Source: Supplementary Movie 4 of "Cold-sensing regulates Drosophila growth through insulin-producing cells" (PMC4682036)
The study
The authors ask how rearing temperature influences body size in Drosophila, and examine neurons in the larval head and insulin-producing cells in the brain using calcium imaging, genetic activation or silencing, and growth measurements.

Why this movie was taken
It tests how neurons labelled by the driver line 11216-Gal4 behave when the preparation is warmed. The sample is an early third-instar larva (11216-Gal4/+;UAS-GCAMP6.0/+) with its posterior half removed, held under a coverslip on a temperature-controlled stage. The view is the rostral tip of the head, with clusters of neuronal cell bodies. The single greyscale channel is GCaMP6.0, a calcium sensor that is brighter when calcium rises. Methods describe a fluorescence microscope, 20x objective and 2.56 images per second; the caption calls the movie real-time. The number at top left is temperature in °C, not time; it reads 25.0 in the first frame and 30.2 in the last. No scale bar is shown, and individual cells are not labelled.

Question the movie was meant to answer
Does the GCaMP signal in the neuronal cell bodies change as temperature is raised, and if so, in which cells, when and in which direction?

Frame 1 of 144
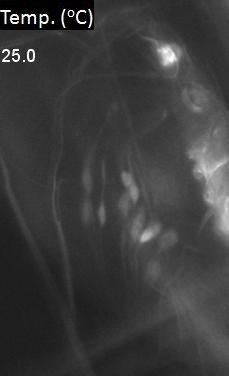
The labelled cells look like peripheral sensory neurons of the larval head. Several spindle-shaped cell bodies sit in loose clusters, and fine processes run from some of them toward the rostral tip, as expected of bipolar neurons that send a dendrite to a sense organ at the surface and an axon back to the brain. They probably belong to the dorsal or terminal organ ganglia, which in other work house chemosensory and temperature-sensing neurons, though the frame alone cannot assign them.

In such thermosensors, temperature alters channel activity and membrane voltage, and depolarisation admits calcium, which GCaMP reports. A warm-activated cell should brighten on heating, whereas a cool-activated cell, if tonically active at 25 °C, should dim as its calcium falls. With the posterior body removed, warming tests which behaviour these neurons show.

At 25.0 °C the somata already differ: one in the posterior part of the main cluster is clearly brightest, two adjoining cells more anterior are intermediate, and others are faint. The bright cell may have higher resting calcium, but sensor expression and focal depth could also explain it, so only change within each cell will be informative. The intense irregular material along the head's edge is probably autofluorescent cuticle or mouthpart tissue rather than neuronal activity.

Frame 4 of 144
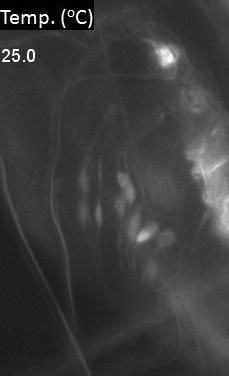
The neurons hold steady calcium while the preparation stays at 25.0 °C. Across these few frames, little more than a second if every acquired image is shown, the brightest posterior soma keeps its lead over its neighbours. The two adjoining anterior cells remain intermediate and the spindle-shaped cells beside them remain faint. No soma shows a calcium transient larger than the frame-to-frame flicker, so this is the baseline for judging the response to warming. It does not yet separate tonic activity in the brightest cell from stronger sensor expression.

The head tissue itself moves slightly: the cell clusters shift together, and the long process at the side of the head blurs and sharpens from frame to frame. Residual muscle contraction in the cut head could do this, as could settling under the coverslip. Such focus changes can mimic small calcium changes, so a real response should differ between neighbouring cells and persist.

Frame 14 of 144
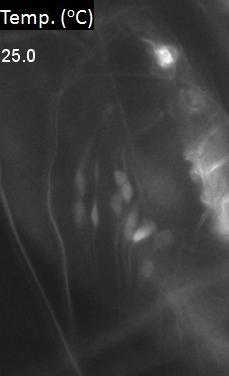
The neurons show no calcium burst at 25.0 °C over roughly four seconds (if every acquired image is shown), but they are not all steady. The brightest posterior soma and the spindle-shaped cells of the other cluster hold their signal within the flicker. In contrast, both members of the anterior pair fade by nearly a fifth, and the rounded soma beside the brightest cell fades by about a quarter. The reading has not changed, so this fade cannot be credited to warming. The cells may be tilting out of focus, their sensor may be bleaching, or calcium may be settling after an earlier stimulus such as handling or the start of illumination. Bleaching alone fits poorly, because neighbouring cells under the same light do not fade as fast.

The head still moves: the clusters shift sideways together and partly return, more than once. This back-and-forth fits weak residual muscle contraction better than simple settling under the coverslip. The fading cells are therefore the least reliable for judging a later response, since any further loss in them would start from a baseline that is already falling.

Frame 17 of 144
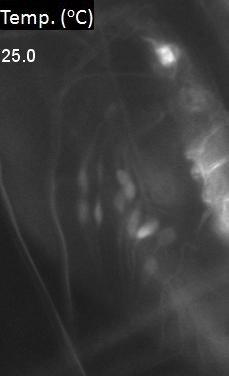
The neurons are still at their 25.0 °C resting state, and the head makes another small movement rather than a calcium response. The cell clusters drift back together over all three image steps, about a second at the stated acquisition rate, and travel more than twice as far as the autofluorescent material at the head's edge. Soft tissue sliding inside the head, as when surviving muscle relaxes after a weak contraction, would look like this.

As the movement proceeds, the last frame blurs the long process beside the clusters, softens the narrow spindle-shaped soma and makes the border between the two anterior cells harder to see. These structures lose sharpness together, so the tissue has probably left the focal plane; a calcium fall in all of them at once is less likely. The brightest posterior soma stays well ahead of its neighbours, which gives no sign that its resting calcium has changed. Slight dimming of the narrow spindle-shaped cell would therefore be weak evidence of a thermal response later.

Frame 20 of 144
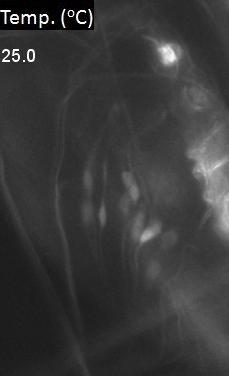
The neurons remain at their 25.0 °C baseline, while another small head movement brings more of their anatomy into focus. The narrow spindle-shaped cell sharpens by the next frame and shows a thin process running anteriorly. The brightest posterior soma now shows a fine process leaving its posterior end. Farther forward, faint processes from the two sides of the cluster converge toward a common point near the rostral tip. This arrangement strengthens the bipolar reading: dendrites probably bundle toward a shared sense organ, and axons run back toward the brain.

The clusters move farther than the autofluorescent material along the head's edge, so soft tissue is shifting inside the head, as residual muscle contraction would cause; stage drift would carry both equally. The brightest soma looks slightly dimmer by the end, but with the tissue changing focus and the temperature constant, this is not convincing evidence of a calcium fall.

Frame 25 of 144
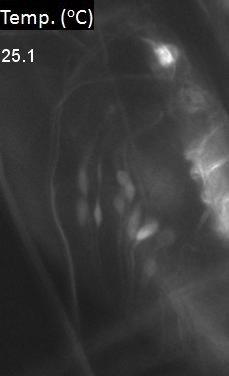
The neurons have not visibly responded as warming just begins: the stage reads 25.1 °C only in the last of these frames. The brightest posterior cell shows no sustained rise or fall, and the narrow spindle-shaped cell stays distinct, with its processes intact. A 0.1 °C step is not necessarily too small to sense. In other work, cool-sensing neurons of the larval dorsal organ signal extremely small temperature changes (PMC10641456). Here, though, the new reading has lasted for one frame, and GCaMP lags behind real calcium changes, particularly when calcium falls, so the absence of a response means little yet.

The anterior pair and the rounded soma beside the brightest cell continue the fade they began in the first frames. By now they have lost well over a third of their starting signal, nearly all of it while the reading was 25.0 °C. Warming therefore cannot be its main cause. Tilt through focus is likely, since the soft tissue keeps shifting sideways, but calcium slowly settling from an earlier stimulus would also fade these cells and spare others.

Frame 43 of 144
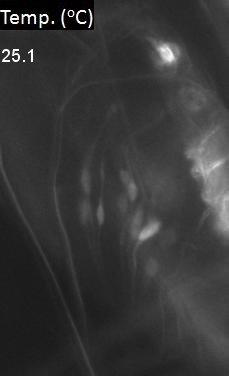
The neurons show no clear calcium response during roughly seven seconds at a reading of 25.1 °C (if every acquired image is shown). That is longer than GCaMP6 should need to reveal a large change, so sensor lag no longer explains the silence. The displayed temperature advances in steps, so the tissue may have warmed a little more or less than it says. The brightest posterior soma wavers by about a tenth but keeps its lead, and the narrow spindle-shaped cell dips once but recovers. Either the warming so far is too small or slow to change their firing appreciably, or little of it has reached the tissue.

The rounded soma beside the brightest cell, the anterior member of the pair and the faint cell just behind that pair keep fading, at a slower pace than during the 25.0 °C baseline. The posterior member of the pair instead weakens and then recovers, as tilt would allow. Meanwhile, the process leaving the brightest soma, probably its axon, becomes clearer, and the body-wall edge repeatedly sharpens and blurs. The head is therefore probably still moving through focus, though a slow calcium decline in the fading cells remains possible.

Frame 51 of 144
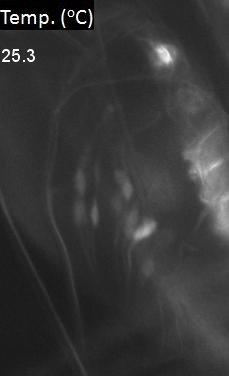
The neurons still show no calcium fall as the reading reaches 25.3 °C. That reading has lasted for less than a second if every acquired image is shown, too briefly to rule out a slow change. The brightest posterior soma if anything gains slightly, by under a tenth since frame 43, and its probable axon stays distinct. This is not convincing warm activation, because the same cell wavered as much at 25.1 °C while the tissue moved, but it shows that warming has not yet silenced it.

The rounded soma beside the brightest cell, the anterior member of the pair and the faint cell behind it continue to fade slowly. They have done so since before warming began, so the loss is not a response to this step.

The narrow spindle-shaped cell is slightly dimmer in the last frame, but its outline and anterior process soften as the clusters shift sideways again. Defocus is the likelier cause, and only a fall that persists once the cell is sharp again would suggest inhibition by warmth.

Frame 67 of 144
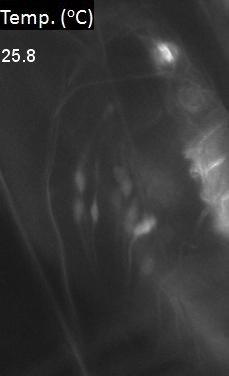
The brightest posterior neuron begins to lose calcium around the step to 25.8 °C, probably the start of inhibition by warmth. Its soma first gains slightly, peaking near frame 58 late in the 25.3 °C reading. It then declines over the following frames and has lost about a tenth by frame 66. The extra drop in the last frame coincides with a shift that blurs the body-wall edge, so some of that step is defocus. The earlier decline is harder to dismiss, because the cell's probable axon stays distinct and the narrow spindle-shaped cell in the other cluster keeps its signal.

The anterior pair also loses about a third of its signal in this interval. Its posterior member had recovered to nearly its early level by the end of the 25.1 °C reading, so its fall now is not simply the old fade and could be a second warmth-inhibited cell. If these losses are real, warming may be reducing a tonic depolarising current, so less calcium enters as firing slows.

In the last frame, the anterior of the two broader spindle-shaped cells brightens by about a fifth. It arrives with the movement, so a change of focus is as likely as a brief calcium rise.

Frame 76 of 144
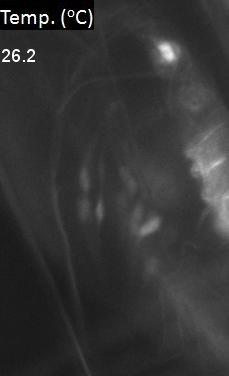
The brightest posterior neuron keeps losing calcium as the reading goes from 25.8 to 26.2 °C, which makes inhibition by warmth more likely. Its signal rebounds briefly as the last shift is undone, so part of that dip was tilt. It then falls in almost every image, by about 15% in roughly two seconds (if every acquired image is shown), before any new abrupt movement. The narrow spindle-shaped cell stays sharp and holds its signal over the same frames, so bleaching or general defocus explains the difference poorly. The posterior member of the anterior pair weakens a little further, and no cell brightens in a lasting way.

The last frame brings a sharper drop, when a sudden shift carries the clusters sideways, probably another muscle twitch. The brightest soma's axon-like process almost vanishes, the narrow spindle-shaped cell softens, and the intense rostral spot and long side process blur too. Because structures other than the somata change at once, defocus must contribute to this step. Whether calcium has also fallen can be judged only once the tissue is sharp again.

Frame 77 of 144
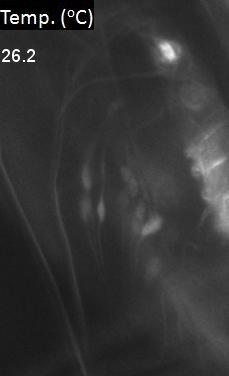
The brightest posterior neuron does not recover its signal as the tissue comes back into focus, which supports a real calcium fall in a warmth-inhibited, cool-activated cell. In one frame step, about 0.4 s if every acquired image is shown, the narrow spindle-shaped cell sharpens and regains its earlier signal, and the long side process and body-wall edge become crisp. Fine processes reappear behind the spindle-shaped cells and converge posteriorly, probably their axons gathering into a nerve toward the brain. Those cells had therefore only been defocused.

The brightest soma's outline also becomes clearer, but its signal stays at the lower level or slips slightly. Refocusing alone should not leave it dim, although one frame is weak evidence. The head has not yet returned to where it was: the clusters move a little farther in the same direction, so this cell may still be tilted differently from its neighbours. The reading stays at 26.2 °C, and no soma clearly brightens as a warm-activated cell would.

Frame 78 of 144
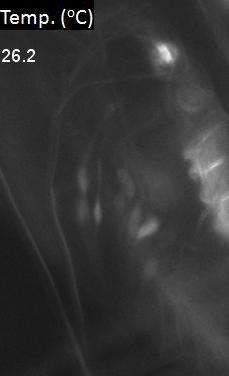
The head swings back toward its earlier position at an unchanged reading of 26.2 °C, completing the twitch, and the neurons show no new calcium response. The sharpness gained at frame 77 is partly lost: the narrow spindle-shaped cell dims slightly and softens, and the probable axons behind its cluster fade. This shared loss fits tissue leaving focus better than simultaneous calcium loss. The autofluorescent material now moves along with the clusters, so much of the head probably shifts or turns, rather than only the soft tissue inside it.

The brightest posterior soma keeps its reduced signal and its lead, with no further clear fall. It looks narrower and more tapered posteriorly, and the soma beside it now appears as an elongated spindle, so this pair is probably being viewed at a different tilt. The cell's signal is nearly the same at both tilts and well below its level before the twitch, which makes tilt alone a less likely reason for the loss and inhibition by warmth a likelier one. Still no soma brightens as warm activation would require.

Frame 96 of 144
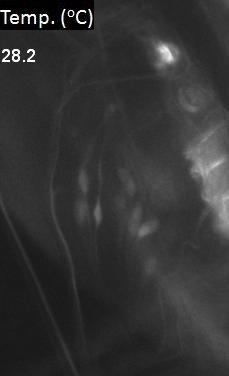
The brightest posterior neuron loses more calcium as the reading goes from 26.2 to 28.2 °C, continuing the decline that began at 25.8 °C. Its soma dims by roughly another quarter over about seven seconds (if every acquired image is shown), mostly up to the middle of the 27.0 °C reading, and then nearly levels off. It is now at about half its peak, and its lead over the narrow spindle-shaped cell is nearly gone. That neighbour holds or slightly gains signal while its probable axon reappears, so general defocus or bleaching explains the difference poorly. The brightest soma fades unevenly along its length, however, so some local tilt may contribute.

The cell was probably tonically active at 25 °C, and warming may be reducing a depolarising current, so calcium is cleared faster than it enters. In other work, cool cells of the dorsal organ likewise lose calcium on warming, at a cooler range (PMC4851551). The anterior of the two broader spindle-shaped cells brightens by about a fifth to a quarter for one or two seconds just after the twitch at frames 76 to 78. A brief calcium rise is possible, but so is a change of focus. The other somata change little, so the sustained response looks selective.

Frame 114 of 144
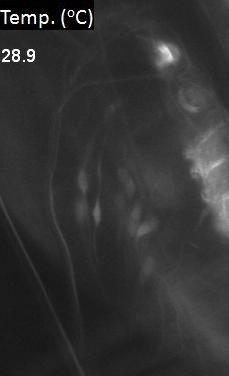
The brightest posterior neuron probably continues to lose calcium as the reading goes from 28.2 to 28.9 °C, but more slowly than before. Its soma holds fairly steady through the 28.2 °C reading, then dims modestly over the 28.9 °C period, for a loss of about 10 to 20% across the interval. It ends close in brightness to, or below, the narrow spindle-shaped cell, which keeps its signal and sharp outline.

The decline takes seconds, slower than GCaMP6 typically needs to report a fall, so firing or calcium entry is probably being turned down gradually with warming rather than switched off abruptly. This fits a cool-activated cell losing its tonic drive. However, the soma also softens slightly, while the cell behind it becomes longer and better defined, so local tilt could account for part of the loss. The remaining signal may be residual calcium or simply the sensor's baseline fluorescence.

The anterior of the two broader spindle-shaped cells brightens again, by about a quarter, around frames 100 to 102 and fades within about two seconds. A small tissue shift comes just before it, as with its earlier brief rises, so movement through focus or a movement-linked calcium rise are both possible. No soma shows a lasting rise as a warm-activated cell would.

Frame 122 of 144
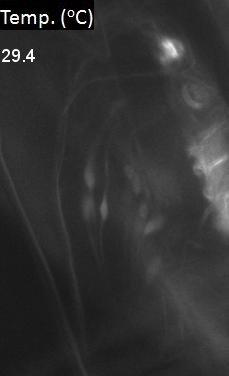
The brightest posterior neuron stays at its reduced calcium level through the 29.2 °C reading, with no further fall until the head moves. Its plateau, about two seconds if every acquired image is shown, suggests that most of the fall in tonic drive has already happened, or that the signal is nearing the sensor's baseline.

As the reading reaches 29.4 °C, the head shifts abruptly, probably in another muscle twitch, and the somata and side process blur together. By the next image the narrow spindle-shaped cell is sharp again, and the probable axons of its cluster converge posteriorly. The formerly brightest soma remains dull, which is compatible with warmth inhibition. However, it is also soft-edged, the spindle beside it now looks short, and the cell behind it fades, so this cluster has probably tilted separately. This last dimming therefore adds little to the earlier, slower decline. No soma brightens as a warm-activated cell would.

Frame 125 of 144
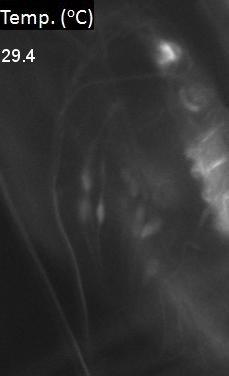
The neurons show no new calcium response while the stage holds at 29.4 °C, over about one second if every acquired image is shown. The formerly brightest posterior soma stays dull but visible, neither recovering nor falling clearly further. This is compatible with tonic drive that warming has already reduced, although the tilt noted at frame 122 has not been undone: the soma still looks soft-edged, and the one beside it becomes longer again.

The narrow spindle-shaped cell and its processes stay distinct at first, then soften in the last frame as the head moves again. Its two neighbours and the probable axons behind them fade with it, and the body-wall edge blurs, while the posterior stretch of the long side process remains sharp. Tissue rotating through focus explains that pattern better than a sudden calcium loss in several cells, so this dip is not evidence of warmth inhibition there. No soma brightens as a warm-activated cell would.

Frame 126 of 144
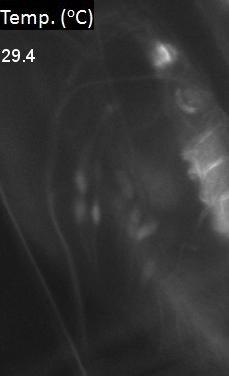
The head moves again while the stage holds at 29.4 °C, and the neurons show no new calcium response in this single frame step (about 0.4 s if every acquired image is shown). The autofluorescent mouthpart or cuticle material travels with the cell clusters, so most of the head is displaced together, as at frame 78. Another muscle twitch is likely, though slippage under the coverslip would look similar.

The posterior stretch of the long side process, still sharp at frame 125, now blurs, and the narrow spindle-shaped cell and the probable axons behind its cluster soften further. Meanwhile, a small spot becomes clearer where the probable dendrites converge anteriorly. Tissue tilting through focus explains these opposite changes better than calcium changes within the cells.

The formerly brightest posterior soma stays dull, without recovery or clear further loss. That remains compatible with warmth having already reduced its tonic drive, but adds no new evidence. No soma brightens as a warm-activated cell would.

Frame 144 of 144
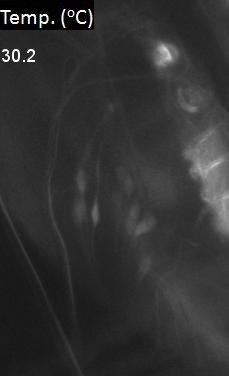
The formerly brightest posterior neuron stays at low calcium as the reading goes from 29.4 to 30.2 °C, which supports inhibition by warmth. Early in the interval, still at 29.4 °C, the head settles back into focus: the narrow spindle-shaped cell sharpens, and its anterior dendrite and probable axon reappear. The posterior soma becomes better defined and slightly clearer too, so part of the dullness at frames 122 to 126 was tilt, but it does not regain its original lead. It then looks slightly duller through 30.2 °C while the spindle-shaped cell holds its signal; this change is small and could be residual focus change. The anterior of the two broader spindle-shaped cells is again brighter for a few seconds after the head moves, then returns to its usual level, so this is not a lasting response to warmth.

Across the movie, the most convincing response is a gradual, selective calcium fall to about a third or two fifths of the soma's peak. It starts near 25.8 °C and is nearly two thirds complete before the reading reaches 27.0 °C, probably as warming withdraws tonic depolarising drive from a cool-activated neuron. No soma shows the lasting rise that warm activation would require. Without re-cooling, the movie cannot show whether calcium recovers, which would best exclude bleaching or lasting tilt.

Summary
The labelled cells are probably bipolar sensory neurons, sending dendrites toward a common anterior point and axons toward the brain. At 25.0 °C (frames 1–24, about 0–9 s if every acquired image is shown), one posterior soma is brightest and an anterior pair intermediate. Head movements repeatedly tilt cells through focus. The pair and a rounded soma beside the brightest cell lose over a third of their signal in this baseline, before any warming is displayed. The brightest soma peaks near frame 58 (about 22 s, 25.3 °C). It then declines from about 25.8 °C, has lost over a third by frame 78 (about 30 s, 26.2 °C) and about half by frame 96 (about 37 s, 28.2 °C). It ends near a third to two fifths of its peak at 30.2 °C (about 56 s). The narrow spindle-shaped cell in the neighbouring cluster keeps its signal. The likeliest reading is that warming withdraws tonic depolarising drive from some cool-activated neurons, so less calcium enters. No soma shows a lasting rise.

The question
The movie answers partly. GCaMP signal falls during warming in the brightest posterior soma. Nearly two thirds of the fall comes between frames 58 and 84, before the reading reaches 27.0 °C. It persists when other structures return to focus (frames 77–79) and does not reverse. The narrow spindle-shaped cell does not dim, while the autofluorescent head edge loses under a fifth over the whole movie, so uniform bleaching or defocus is not enough. The posterior member of the anterior pair also drops by more than half between frames 49 and 70, and may be a second responder. The other fading cells began at 25.0 °C, so their loss is not attributable to warming. The direction is therefore downward in a subset, starting near 25.8 °C. A precise threshold cannot be set, because the displayed temperature advances in steps, the tissue moves and it is never re-cooled.

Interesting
First, neurons labelled by one driver differ: the posterior soma dims while the neighbouring spindle-shaped cells persist. The paper's cooling movie of the same driver (Supplementary Movie 3, another animal) fits this. There, some cells brighten several-fold as the reading falls from 25.5 to 25.0 °C and fade again on rewarming, while others change less. I am moderately sure that only some labelled cells are cool-activated, though cells cannot be matched between animals. Volumetric imaging with a calcium-insensitive marker and repeated cooling and warming would test it.

Second, the brightest cell starts to fall after less than 1 °C of displayed warming, so it may fire tonically at rearing temperature and signal warmth by falling silent. My confidence is moderate for the early onset and low for tonic firing, because a bright cell makes a fall easier to see and may simply express more sensor. Electrical recording, or GCaMP normalised to a co-expressed marker, would separate these.

Third, the anterior of the two broader spindle-shaped cells brightens by about a fifth to a quarter for one to a few seconds near frames 67, 79, 100 and 129, each time around a head movement. These could be movement-linked calcium rises or changes of focus, and my confidence in calcium is low. Imaging whole cell volumes in a paralysed preparation would tell which.

